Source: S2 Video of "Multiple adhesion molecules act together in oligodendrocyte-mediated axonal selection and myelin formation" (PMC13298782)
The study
The authors use living zebrafish larvae to test what three adhesion molecules linked to myelin (Cadm4, Cntn1b and Mag) do when oligodendrocytes select axons and form myelin, comparing wild type with double and triple knockouts.

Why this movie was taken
It is the wild-type reference for the knockout movies. An anaesthetised larva, mounted on its side, was imaged by confocal microscopy in the spinal cord at about 2.5–3.5 days post fertilization, 28.5 °C. A single oligodendrocyte-lineage cell is sparsely labelled with myrf:EGFP-CAAX, a membrane-targeted EGFP that outlines the cell body, processes and any myelin sheaths. One panel, apparently shown in inverted grey (dark = signal), as a projection of a z-stack with 0.5 µm steps. By the paper's convention, dorsal is up and anterior left. One frame every 15 min for 13 h (53 frames); the printed clock runs from 00:00 to 13:00 h. Scale bar 10 µm. Yellow arrowheads were added by the authors to mark places of interest.

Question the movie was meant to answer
How do the processes and any sheaths of an individual wild-type cell behave over these 13 h?

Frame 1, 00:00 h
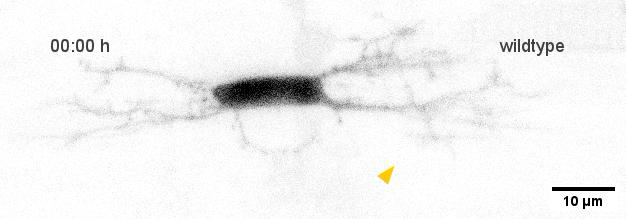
This oligodendrocyte-lineage cell is still exploring axons and has no sheath I can identify. Expression from the myrf promoter suggests it has committed to differentiate, because Myrf is a transcription factor that drives the myelin programme, and membrane-bound EGFP outlines its surface. The axons around it are unlabelled, so contact with them can only be inferred from the shape of its processes.

In zebrafish generally, such a cell tests many axons with actin-rich, short-lived processes. It keeps some contacts, wraps them and lengthens them into sheaths within a window of several hours, and withdraws others. Adhesion molecules such as Cadm4, Cntn1b and Mag could influence which contacts last; this wild-type cell shows the normal sequence for comparison with the knockouts.

At present the cell has an elongated soma, about 17 µm long, and thin branched processes reaching roughly 30 µm or more anteriorly and posteriorly. This polarity probably follows the longitudinal axon tracts. The branches carry small twigs and uneven swellings, fitting exploratory processes better than smooth, even-edged sheaths. One fine process arches ventral to the soma, perhaps along another cell or axon. The authors' arrowhead points to faint ventral posterior branches, a place to watch for a contact that stabilizes or retracts.

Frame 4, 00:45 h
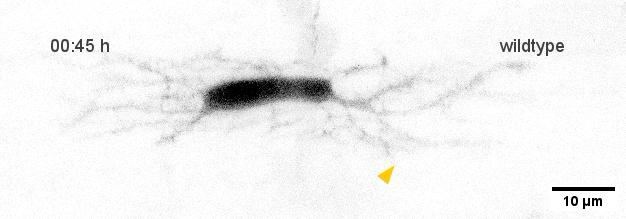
The oligodendrocyte is still sampling its surroundings, replacing most of its fine processes faster than the 15-min sampling can follow, and no process has become a sheath. The ventral arch broke up within the first 15 min, so it was not a lasting contact. A long posterior process with a swollen tip, reaching about 35 µm from the soma at 00:15, was no longer recognizable by 00:30. The anterior arbor shortened into a bushy tuft, then spread out again by 00:45.

This turnover probably reflects cycles of actin-driven extension and withdrawal, with most axon contacts too weak to hold. The region to follow is ventral and posterior, where new branches left the posterior pole by 00:15 and a tuft now ends near the arrowhead. Branches have kept occupying that area, but I cannot tell whether any single one persisted.

The soma also lengthened from about 17 to 20 µm and narrowed slightly toward its posterior end, perhaps as it adjusted to the surrounding tissue.

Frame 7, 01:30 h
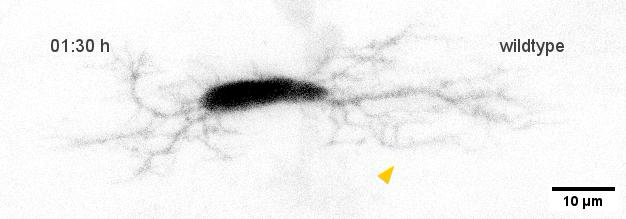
The oligodendrocyte is still in its exploratory phase, and the site at the arrowhead looks repeatedly revisited rather than held by one stable contact. At 01:00 a branch descended there and ran posteriorly. By 01:15 that course was no longer recognizable, and a faint, nearly vertical process reached down instead. At 01:30 a thin branch again runs lengthwise there for roughly 10 µm, probably along an axon, but it is too faint and uneven to call a sheath.

Elsewhere, a steep dorsal process at 01:00 was gone 15 min later, and a process curling back beneath the soma at 01:15 was also lost. The anterior arbor went from a long branch to fine loops, then to coarser branches, one hooking dorsally.

The posterior midline branch may be more durable: a similar path is occupied from 01:00 and looks more distinct by 01:30. It could be a supporting trunk carrying short-lived twigs. The soma stays near 20 µm long, its posterior end now tapering toward this branch.

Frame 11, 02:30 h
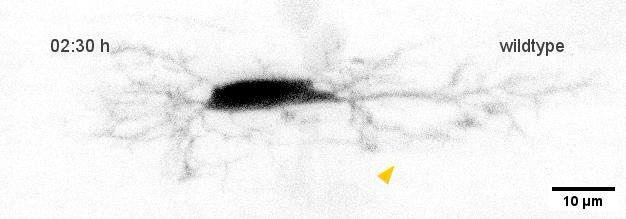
The oligodendrocyte keeps exploring with its fine twigs but is holding on to a few supporting branches. The posterior midline trunk stays on nearly the same path throughout, which supports its reading as a durable branch. Its end is rebuilt at almost every sample: a dense tuft at 01:45, a fan of lengthwise twigs at 02:15, then a longer branch reaching roughly 40 µm behind the soma. A microtubule-supported shaft with actin-rich tips would explain this contrast, but neither is labelled.

At the arrowhead, the lengthwise branch seen at 01:30 is already lost at 01:45, so that contact failed within one sample. A short descending branch remains near the posterior pole, ending in a swelling at 02:30, with a faint lengthwise process beyond it. The cell may be retesting the same axons from a steadier base.

The anterior arbor changes from coarse branches to a wide fan, and two thin dorsal processes at 01:45 are gone 15 min later. The soma's posterior end now narrows into the trunk. I see no definite sheath.

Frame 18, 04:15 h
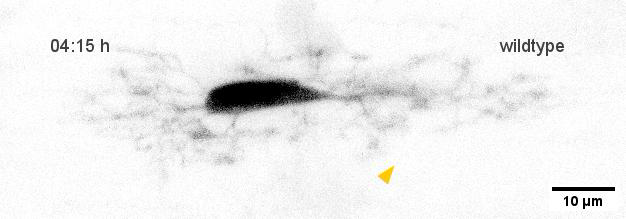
The oligodendrocyte is still exploring, but some contacts now outlast a single sample, so axon selection may be becoming graded rather than all-or-none. A branch descending from the anterior pole to a swollen foot stays recognizable from 02:30 to 03:30, then fades and is gone by 04:15. Surviving an hour evidently does not commit the cell to wrapping.

Beneath the soma, a fine process drops down and bends lengthwise at a similar place from 03:30 to 04:15. It may be holding an axon, but remains too thin and uneven to call a sheath.

At the arrowhead, a branch runs posteriorly at 03:45, but only a short, swollen-tipped twig remains by 04:15: another failed or interrupted attempt. Thin processes also arch over the soma at 04:00–04:15, extending the search dorsally.

The posterior trunk keeps its proximal path, but by 04:15 its distal course breaks into faint twigs, so my durable-branch reading now holds only near the soma.

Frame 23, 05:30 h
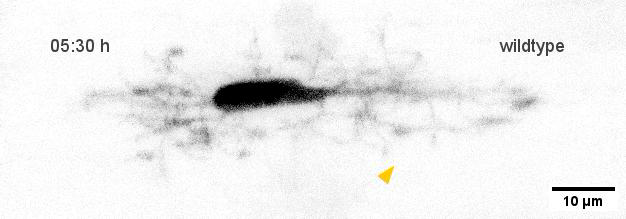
The oligodendrocyte is still exploring, but it rebuilds less of its arbor at each sample and orders its posterior side along the axon tracts. By 05:15–05:30 both anterior and posterior arbors resemble the previous sample much more than they did around 04:15, the first sign that contacts are being kept across the whole cell. From 05:00 a faint process runs lengthwise just ventral to the trunk. By 05:30 it spans roughly 20 µm and ends near a dense swelling about 33 µm behind the soma. Probably the cell is following an axon it favours, but the process is thin and beaded, so it may be a candidate contact rather than a sheath.

At the arrowhead, a forked branch descends at 04:30 and is replaced by a fainter twig whose tip stays at a similar place through 05:30. Either one contact is holding or the same axon is being retested. Beneath the soma, a small foot likewise recurs from 04:30 to 05:30, although the thread leading to it fades.

Turnover continues dorsally: an oblique branch at 04:45 loses its shaft by 05:00, yet a small foot is back close to its tip at 05:15, so this site may also be under retest. Steep processes appear from 05:15. Anteriorly, the fine mesh gives way to fewer, coarser swellings by 05:30, perhaps an early pruning of twigs, though this arbor has alternated before.

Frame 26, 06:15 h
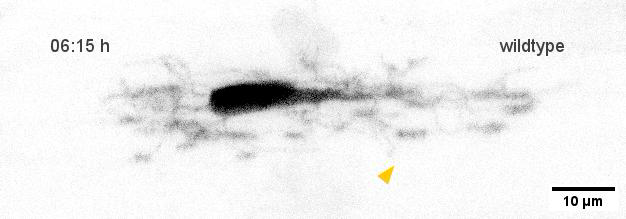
The oligodendrocyte is probably moving from broad sampling toward holding selected axons, because several short contacts now last through every sample. Ventral to the trunk, the swelling just above the arrowhead stays in place and lengthens from about 3 to 4–5 µm along the tract, and another about 13 µm behind it spreads from about 4 to 6 µm. The thread joining them breaks up by 06:15, so the 20-µm process I treated as one candidate contact looks more like two separate footholds.

The foot beneath the soma and a similar patch ventral to the anterior arbor also persist, and a flat patch now lies along the dorsal face of the soma. Flattened, lengthwise membrane could be the start of wrapping; in other zebrafish work, with labelled axons, cylinders as short as 2 µm already counted as immature ensheathments (PMC10198724). Here the patches lack clear sheath edges and could still be stalled tips.

Exploration continues alongside. Nearer the arrowhead, a twig broadens into a foot at 05:45 but is only a faint thread by 06:15. The steep process above the soma is lost by 06:15. Dorsal to the trunk, a compact lengthwise patch about 3 µm long forms at 06:00 and is carried on an oblique branch by 06:15.

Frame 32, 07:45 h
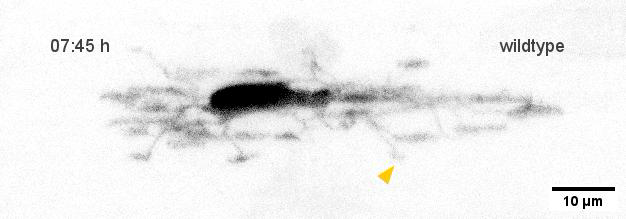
The oligodendrocyte now appears to be turning some footholds into early ensheathments while it keeps testing other axons. The farther ventral posterior contact grows along the tract from about 6 to 8 µm, with most of the gain by 07:30, and becomes a smoother, more even strip. The nearer one lengthens only slightly, to roughly 6 µm. At the posterior end of the arbor a third contact lengthens most, from about 5 to 9 µm, its tip carrying the arbor about 4 µm farther along the tract. Membrane spreading along an axon after a contact is secured would explain this, making these good candidates for nascent sheaths, though wrapping itself cannot be resolved.

At the arrowhead, a small foot at 06:30 is lost at 06:45 and back at the same place by 07:00, on a clear stalk by 07:15. The foot is weaker at 07:45, so this contact remains uncertain. Zebrafish oligodendrocytes often wrap and unwrap one stretch of axon two or three times before a sheath holds (PMC10198724), and this site may be such a case, though its axon is unlabelled. The foot beneath the soma and another ventral to the anterior arbor are still held, now on clearer stalks.

Dorsally, the short lengthwise patch above the trunk is distinct by 07:45, suggesting another axon being held. The patch along the dorsal face of the soma has also lasted and is about 5 µm long.

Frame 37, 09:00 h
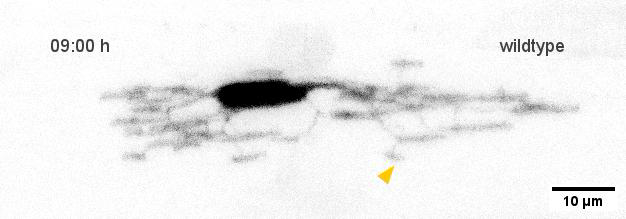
The oligodendrocyte is consolidating: it holds more lengthwise contacts while losing exploratory twigs, as expected if selected axons are starting to be ensheathed. The farther ventral posterior candidate sheath lengthens only modestly, from about 8 to 10 µm, the nearer one to roughly 7–8 µm, and the most posterior strip from about 9 to 11 µm. At the arrowhead, a small T-shaped foot stays on its stalk through every sample, so the contact I called uncertain is now holding.

Beneath the soma, two patches look like one lengthwise strip by 08:30–08:45, with a clearer connecting process to the posterior side. They could be segments meeting on one axon or lying on neighbouring ones. The lower foot there also persists, flattened to 5–6 µm, as do the patches dorsal to the trunk and to the soma, while the steep process above the posterior neck fades away.

Between 08:45 and 09:00 the thick posterior neck abruptly gives way to a slender dorsal stalk, and the soma shortens to about 14–16 µm. The soma does not swell as the neck thins, so there is no sign that the neck's contents were drawn into it. Cytoplasm may have shifted elsewhere, or the soma may have been squeezed or tilted by its surroundings, since it also moves about 1 µm dorsally. The link to the posterior arbor and the contacts themselves are kept.

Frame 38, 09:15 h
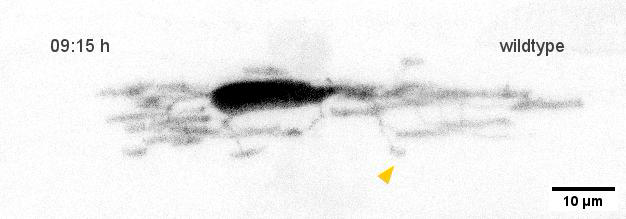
The oligodendrocyte reshapes its cell body while keeping most of its axon contacts, so the contacts seem to be anchored independently of the soma. The soma lengthens from about 15 to 19–20 µm, mostly posteriorly, and a broad tapering neck again leads into the posterior trunk. The thinning of the neck was therefore brief and reversible, seen at a single sample. Cytoplasm or organelles shifting between soma and trunk, or squeezing by neighbouring tissue, could explain it, but neither can be seen.

The strip beneath the soma keeps its place and its posterior link, with denser membrane at its posterior end. The lower foot also holds on its stalk. At the arrowhead, the foot remains on its stalk but looks smaller and more hooked, so it is held without growing. Both ventral posterior candidate sheaths persist and their facing ends now meet along the tract, with a faint strand of membrane just ventral to the farther one, perhaps early extension. The posterior dorsal patch shortens from about 5 to 3–4 µm.

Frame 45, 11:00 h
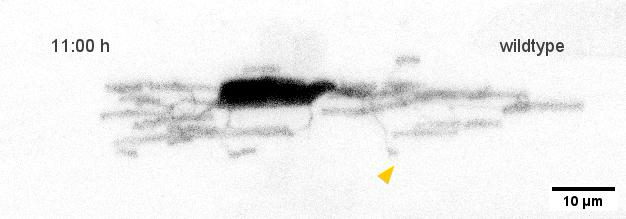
The oligodendrocyte has largely stopped broad sampling and is maintaining a chosen set of axon contacts. For almost two hours the main ones recur in every sample, unlike the early arbor, which was rebuilt every 15 min. Both ventral posterior candidate sheaths are now smooth strips. The nearer is about 10 µm long; the farther has spread about 5 µm anteriorly and reached about 14 µm. They now run side by side for about 7 µm at different dorsoventral levels, so they probably lie on neighbouring axons. The most posterior strip also lengthens, from about 11 to 13 µm.

The strip beneath the soma loses its dense posterior end by 09:30 and becomes more even, as if membrane had spread along it, while keeping its posterior connection. By 11:00 the anterior mesh resolves into more parallel, lengthwise strips, probably also early sheaths, though wraps remain unresolved.

Persistence does not guarantee growth. The lower foot and posterior dorsal patch stay about 4–5 µm long, and the arrowhead foot shrinks from about 3 to 2 µm on its stalk. It may be heading for withdrawal, perhaps because adhesion or axonal signals are insufficient. The soma's anterior end becomes blunter after 10:00 without disrupting these contacts.

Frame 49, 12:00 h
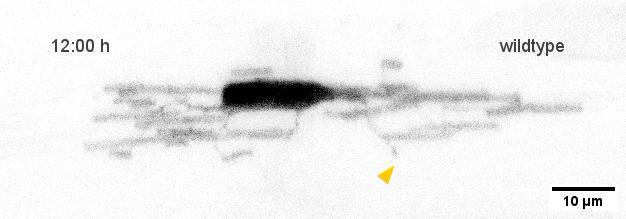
The oligodendrocyte now seems to be sorting its contacts, lengthening some probable early sheaths while giving up at least one weak foothold. The most ventral long anterior strip advances at every sample and reaches about 4–5 µm farther along the tract within the hour. That is fast: zebrafish sheaths imaged a little later in development lengthened on average about 1 µm per hour (PMC6805957). Membrane added to a spreading sheath edge would explain this, though its wraps remain unresolved. The most posterior strip also gains about 2 µm, by extending back toward the soma.

At the arrowhead, the foot shrinks to a dot by 11:30 and is only the thin end of its stalk by 12:00. This strengthens the case that the contact is failing rather than maturing. Its stalk may persist because it also appears to serve the nearer ventral posterior candidate sheath, which gains 1–2 µm at its stalk end meanwhile.

The posterior dorsal patch slides about 2 µm anteriorly without lengthening, perhaps with its axon or by unequal gain and loss at its ends. Beneath the soma, the posterior connecting process shifts anteriorly and meets the strip's end more clearly, so a supply link can be remodelled without losing the contact.

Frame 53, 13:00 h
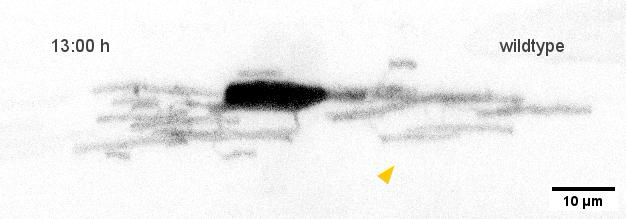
The oligodendrocyte ends the movie keeping and extending most of its chosen contacts while completing the loss of one. At the arrowhead, the thin remnant is gone by 12:15 and does not return. After hours of retesting and a foot held from about 07:00, that contact failed, yet its shared stalk still reaches the nearer ventral posterior candidate sheath.

The farther ventral posterior candidate gains about 3 µm, mostly posteriorly, and is now about 17 µm long; the nearer one changes by less than 1 µm and stays near 12 µm. The most posterior strip lengthens in both directions by roughly 3 µm in total, to about 18 µm, and the most dorsal and most ventral long anterior strips each advance about 2 µm away from the soma. Such gradual gains suggest membrane spreading along axons, unlike the early twig turnover. The posterior dorsal patch shifts back posteriorly and regrows to 4–5 µm, so its earlier slide was not lasting. The strip and foot beneath the soma hold.

Over 13 h, this wild-type cell passes from rapid sampling to selective stabilization and probable early sheath growth. Wrapping, and any role of the adhesion molecules, remains unseen.

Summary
An oligodendrocyte chooses axons by making many brief contacts, keeping a few and spreading membrane along those it keeps. From 00:00 to about 04:15, this cell rebuilt most fine processes between 15-min samples, while a posterior trunk held its path near the soma. Between about 04:45 and 06:15 the arbor on both sides of the soma became much steadier and small lengthwise footholds began to last. By 07:45 a ventral posterior contact had smoothed and reached about 8 µm, and the most posterior contact about 9 µm, the first good candidates for nascent sheaths. From about 08:00–09:00 broad sampling had largely stopped, and by 11:00 even strips along the tract replaced the meshwork. By 13:00 those two strips were about 17 and 18 µm long, a growth of roughly 1.5–2 µm per hour, near or a little above the 1.1 µm per hour reported for wild-type zebrafish sheaths (PMC6805957). The foot at the arrowhead appeared and vanished at 05:45–06:45, held from about 07:00, shrank, and was gone by 12:15. Actin-driven probing followed by adhesion and membrane addition would probably explain this sequence, but axons, cytoskeleton, adhesion molecules and wraps are not labelled.

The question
The movie answers the question partly. It shows clearly that this wild-type cell goes from rapid process turnover (00:00–04:15) through selective holding (05:30–07:45) to persistent, lengthening strips (09:00–13:00). Comparing 02:30, 06:15, 09:15 and 13:00 shows the change best. Most contacts held from about 09:15 persist to the end, but the arrowhead foot shows that a contact held for hours can still be lost (07:00–12:15). This fits the arrowheads' stated meaning in the knockout movies, where they mark retracting sheaths. A second wild-type cell filmed in the same study (S6 Video) follows the same order, from mesh to smooth strips, and also loses one small dorsal foot, between 09:00 and 09:45 on its own clock, while its neighbours stay. Whether the strips are wrapped sheaths is not resolved, early tips cannot be tracked individually at 15-min sampling, and two cells cannot show how typical this is or what Cadm4, Cntn1b or Mag do.

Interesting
1. The arrowhead foot failed while the nearer ventral posterior candidate sheath, apparently on the same stalk, survived. That sister gained 1–2 µm as the foot shrank (11:00–12:00) but less than 1 µm after it was gone, so competition for shared membrane is only weakly supported; their axons may differ instead. Loss itself is normal: control zebrafish oligodendrocytes retract about three sheaths each (PMC6912162), and 80–90% of early ensheathments disappear (PMC10198724). Label the axons, ablate one of two sister contacts and measure the other's growth.

2. Anterior and posterior arbors steadied together, mostly between 04:15 and 06:00, and were both nearly unchanged from sample to sample after about 08:00. A cell-wide switch could set the end of sampling. I am fairly sure of the overlap in timing, less of its cause, because the separate processes of one oligodendrocyte can form, grow and retract sheaths at the same time (PMC6912162). Calcium or actin reporters with faster imaging could test for a shared signal.

3. The lower foot beneath the soma and the posterior dorsal patch stayed about 4–5 µm long for hours while other strips grew. Holding a contact and extending it may need different signals, or these patches may meet neuronal cell bodies, which wild-type zebrafish myelin wraps transiently at this age (PMC6805957), or short available axon stretches. Persistence is fairly certain; target identity is unknown. Neuronal labelling followed by electron microscopy would distinguish these.

